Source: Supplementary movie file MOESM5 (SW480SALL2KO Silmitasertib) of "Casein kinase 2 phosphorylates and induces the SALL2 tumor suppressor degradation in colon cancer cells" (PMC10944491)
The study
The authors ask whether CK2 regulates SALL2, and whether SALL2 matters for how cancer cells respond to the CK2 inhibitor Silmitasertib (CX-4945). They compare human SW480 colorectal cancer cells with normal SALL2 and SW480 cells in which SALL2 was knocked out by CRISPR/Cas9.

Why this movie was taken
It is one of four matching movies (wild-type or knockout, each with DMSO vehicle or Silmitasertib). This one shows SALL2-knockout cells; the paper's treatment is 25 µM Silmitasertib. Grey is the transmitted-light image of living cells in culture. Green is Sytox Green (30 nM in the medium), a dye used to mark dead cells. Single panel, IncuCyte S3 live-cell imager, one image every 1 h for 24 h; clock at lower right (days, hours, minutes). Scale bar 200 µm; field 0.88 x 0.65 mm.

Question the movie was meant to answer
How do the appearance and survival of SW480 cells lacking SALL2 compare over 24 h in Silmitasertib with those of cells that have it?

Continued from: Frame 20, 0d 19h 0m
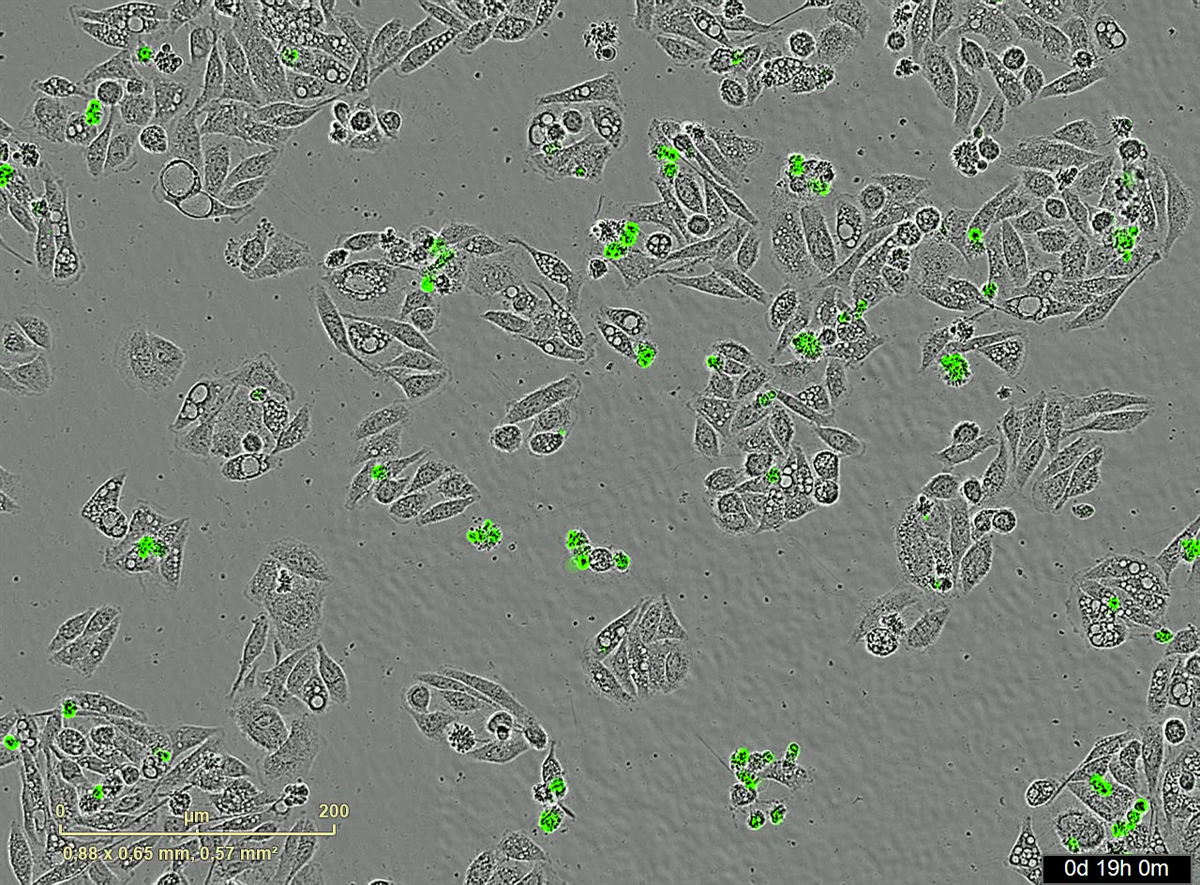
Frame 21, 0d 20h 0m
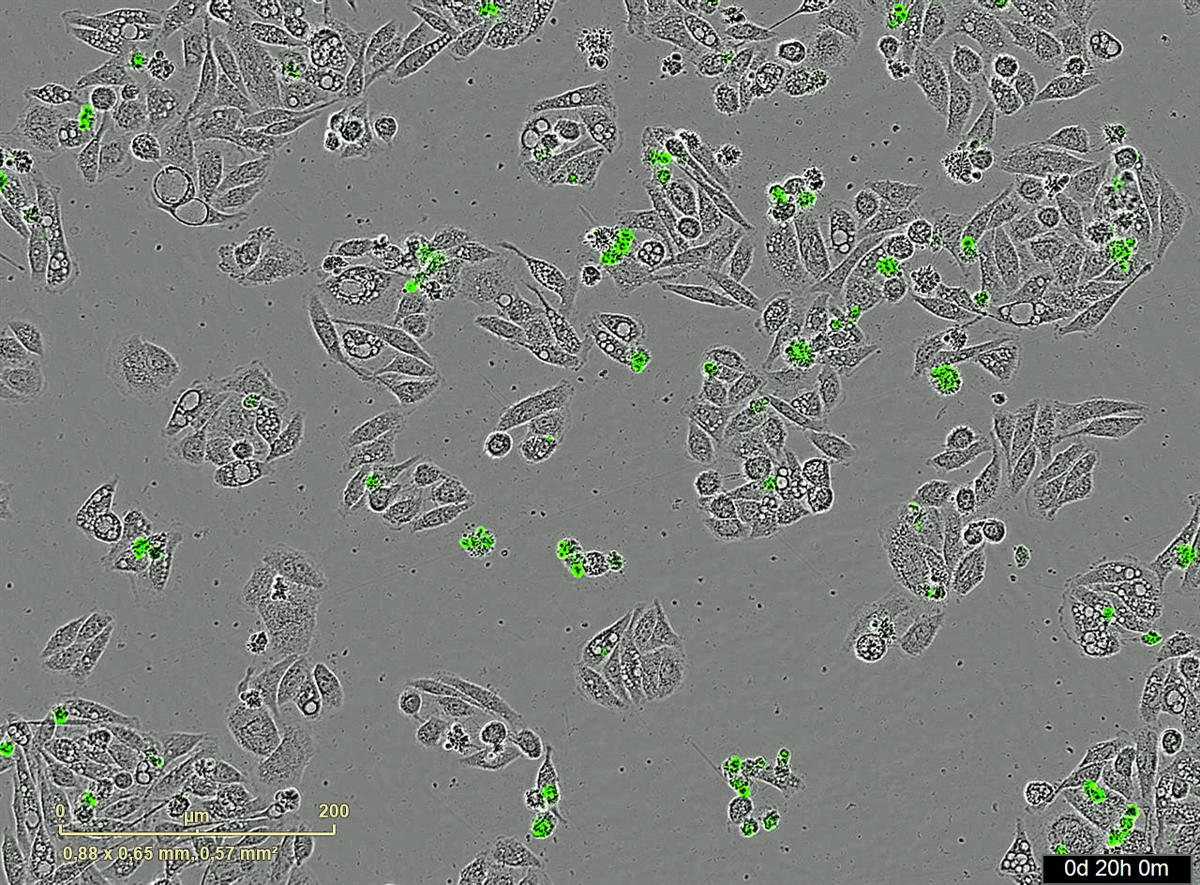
The knockout cells are entering the contracted stage of death faster than their membranes are failing. Within this hour at least three attached cells collapse into spiky or compact bodies: a flat, granular cell on the upper edge of the central island, a broad cell beside the central-right chain of round cells, and an elongated cell between the lower-left islands. All exclude Sytox. Such rapid detachment with surface blebbing fits actomyosin contraction driven by apoptosis, though the route remains unproven. The first two had no giant vacuole, so extreme fluid accumulation is not required for collapse.

One clear new leakage occurs in that chain, where a cell that has been knobbly but sealed since 17 h fills with dye by 20 h. A cell at the left edge of the island below rounds up on retraction fibres, which could be mitosis or early death.

The two upper-left cells with giant vacuoles remain sealed. The fragmented cell at the top is also dye-free, but its scattered remains may simply hold little nucleic acid to stain. Stained cells at the top edge probably just moved into view.

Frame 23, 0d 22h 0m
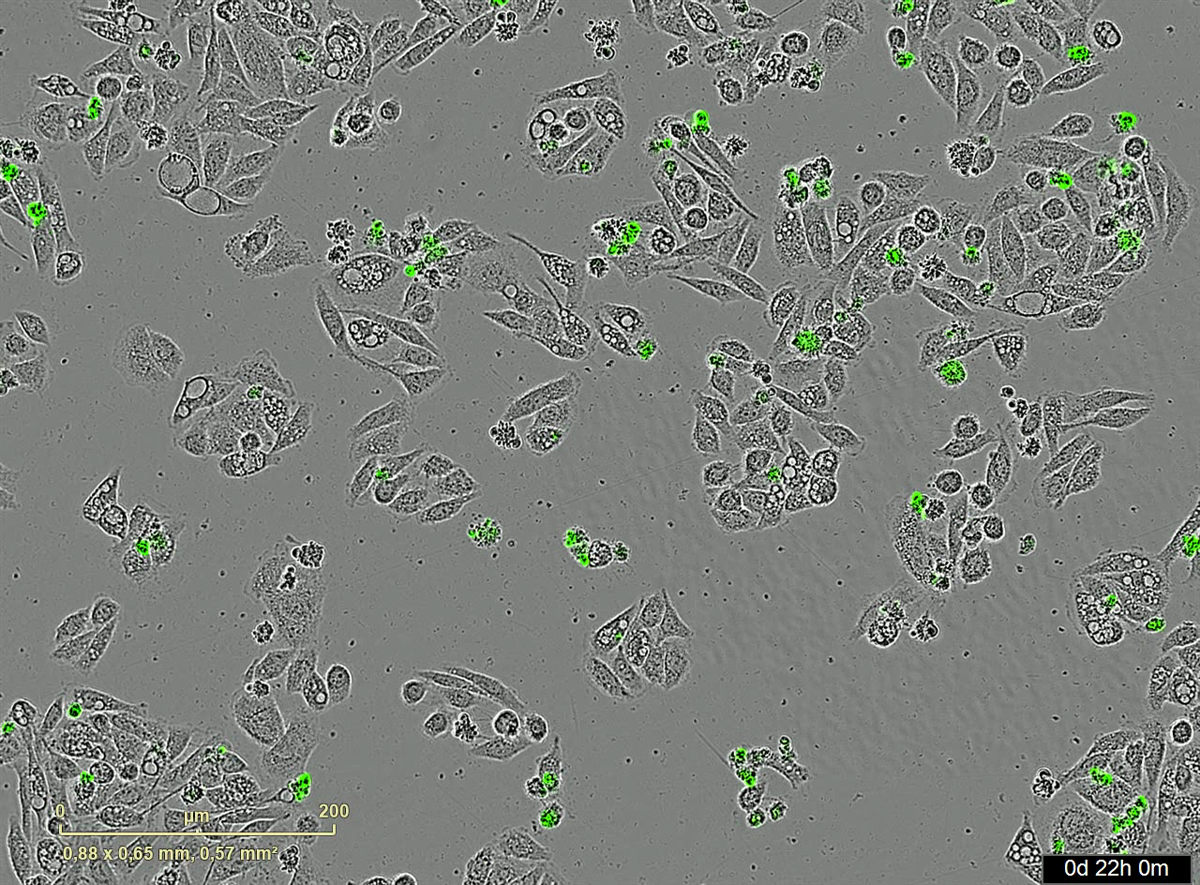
Leakage is catching up with contraction in the knockout cells, while further cells start to collapse. By 21 h Sytox fills a round cell on the lower-left island that had been contracted since about 16 h, the blebbed body at the top of the right-hand island and several cells near the upper-right edge. A knobbly, sealed cell in the right-hand island stains faintly at 21 h and brightly at 22 h, so its membrane probably failed progressively.

New collapses are fast. An elongated cell below the right-hand island becomes spiky bodies by 21 h, and the smooth round cell beside the central pair blebs in the same hour. By 22 h a flat neighbour of a vacuolated right-hand cell is also a compact sphere. All exclude Sytox, consistent with apoptosis-like contraction before leakage.

The lag still varies: the central-right cell that had collapsed by 20 h remains sealed. The two giant-vacuole cells also exclude dye, and the remains of the top cell stay unstained. Many flat cells also persist, so Sytox alone understates injury, yet the population is far from wholly dead.

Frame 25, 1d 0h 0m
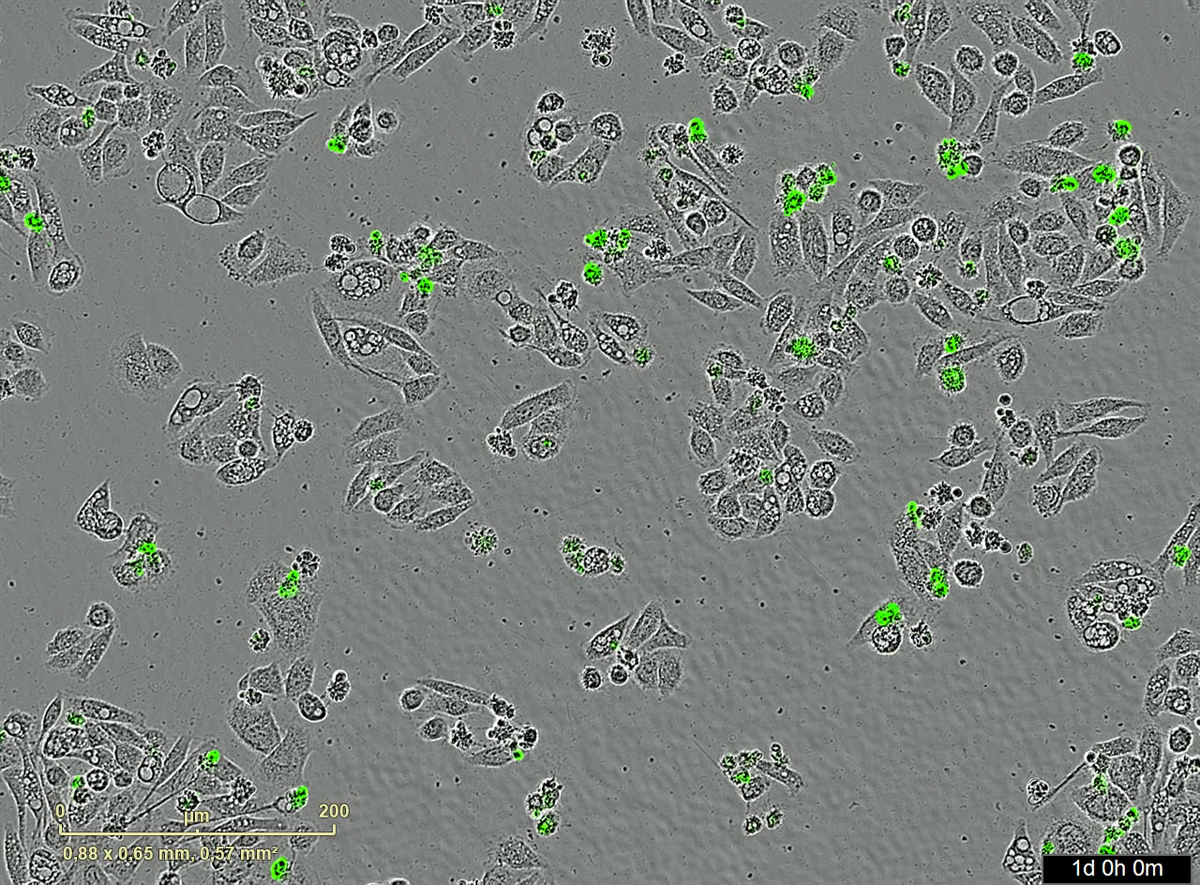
The knockout cells end the 24 h still dying asynchronously, with contraction and leakage both continuing. At the left end of the upper-right island, the cell that collapsed at 19 h stains faintly at 23 h and brightly at 24 h. Sytox also fills a body in the lower-left flat island and a blebbed body beside a vacuolated round cell below the right-hand island. New collapses remain fast: a vacuolated, long-process cell right of the central-left island becomes blebs between 23 and 24 h, and several smooth round cells of the right-hand island fragment, consistent with apoptosis-like contraction.

Some corpses now lose signal. The isolated fragmented cell and the small cluster near it, stained at 14–16 h, have dimmed markedly, probably as nucleic acid degrades or escapes, so a final Sytox count misses some earlier deaths.

The central-right cell collapsed by 20 h and the two upper-left giant-vacuole cells remain sealed. Many flat, attached cells also persist, and a good share of them show few or no clear vacuoles, so the drug has vacuolated only part of this population and killed only part by 24 h. In the matching wild-type movie nearly every cell is vacuolated or blebbed by now, with about four times as many Sytox-positive objects, though that field began denser.

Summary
SALL2-knockout SW480 cells respond to Silmitasertib in overlapping stages: vacuolation of part of the population, contraction, then membrane failure. At 0 h nearly all exclude Sytox. By 2–3 h clear vacuoles appear in many flat cells, while round cells spread into islands. Three divisions can be followed, complete by 4, 5 and 8 h; the last cell was still flat at 5 h. From 6 h some cells hold fewer, larger vacuoles, and one cell goes from five or six to one between 10 and 12 h, best explained by fusion. This resembles the macropinocytic vacuolation reported for this drug in colorectal cancer cells (PMC6347595), although transmitted light cannot identify the compartments or show that CK2 loss causes them.

From 8–9 h individual cells round up and bleb while still sealed. Leakage is local at 7–8 h, spreads from 10–12 h, is most frequent at 14 h and continues to 24 h, when new collapses are also frequent. In cells followed through both steps, leakage came about one to six hours after rounding or blebbing, several times with a clear blister. This fits apoptosis followed by secondary necrosis, but the route is unproven. At 24 h many flat, attached cells exclude dye and have few vacuoles.

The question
Yes, with limits. Set beside its three matching movies, this one shows knockout cells responding more weakly than wild-type. In the drug, wild-type cells vacuolate almost everywhere by 3 h, are packed with large vacuoles by 9 h, and by 24 h are nearly all vacuolated or blebbed. Sytox-positive objects rise from 28 to 233 there and from 14 to 55 in the knockout, passing one and a half times the starting number by about 8 h and 11 h. In DMSO, wild-type goes from 25 to 26 and knockout from 14 to 29, with neither vacuolating like this. The added objects per area covered by cells at the start are still three to four times higher in wild-type. So SALL2 is not strictly required for vacuolation or death, assuming the knockout is complete, but cells without it are less affected over 24 h. This rests on one field per condition; the wild-type drug field began denser, touching cells merge in the count, and the knockout field shifts at 15 h (10 to 46 objects within its constantly visible area). Replicates at equal density, and SALL2 put back into the knockout, would be needed to assign the difference to SALL2.

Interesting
1. Giant vacuoles do not predict death. Two touching upper-left cells, the larger vacuole about 26 µm across, stay sealed to 24 h, while cells without giant vacuoles collapse. Yet across genotypes the more vacuolated population dies more. Vacuolation and killing may therefore be separate outcomes that both depend on drug response. CK2 silencing alone produced vacuoles in colorectal cells (PMC6347595) but not in cholangiocarcinoma cells (PMC6162756), so an off-target share is possible. I am confident of the mismatch in these cells, less so of the separation. Test with dextran uptake, PIKfyve or macropinocytosis inhibitors, a caspase reporter, and a drug-resistant CK2 mutant.

2. Sytox misses deaths at both ends. Some cells bleb for hours before staining, and the isolated cell that stains at 14 h has almost no signal by 24 h. The top cell fragments by 17 h and never clearly stains, either sealed or already poor in nucleic acid. I am confident of the signal changes; nucleic acid loss is a guess. Test with annexin V, a caspase-3/7 dye and a histone reporter. In other colorectal cells a pan-caspase inhibitor did not restore viability (PMC6347595), so the apoptosis-like shape needs such a test.

3. The top cell stays round and undivided for about 16 h before fragmenting. It may have died in mitotic arrest, but one cell that perhaps never spread is weak evidence. Test with a histone reporter and phospho-histone H3 staining.

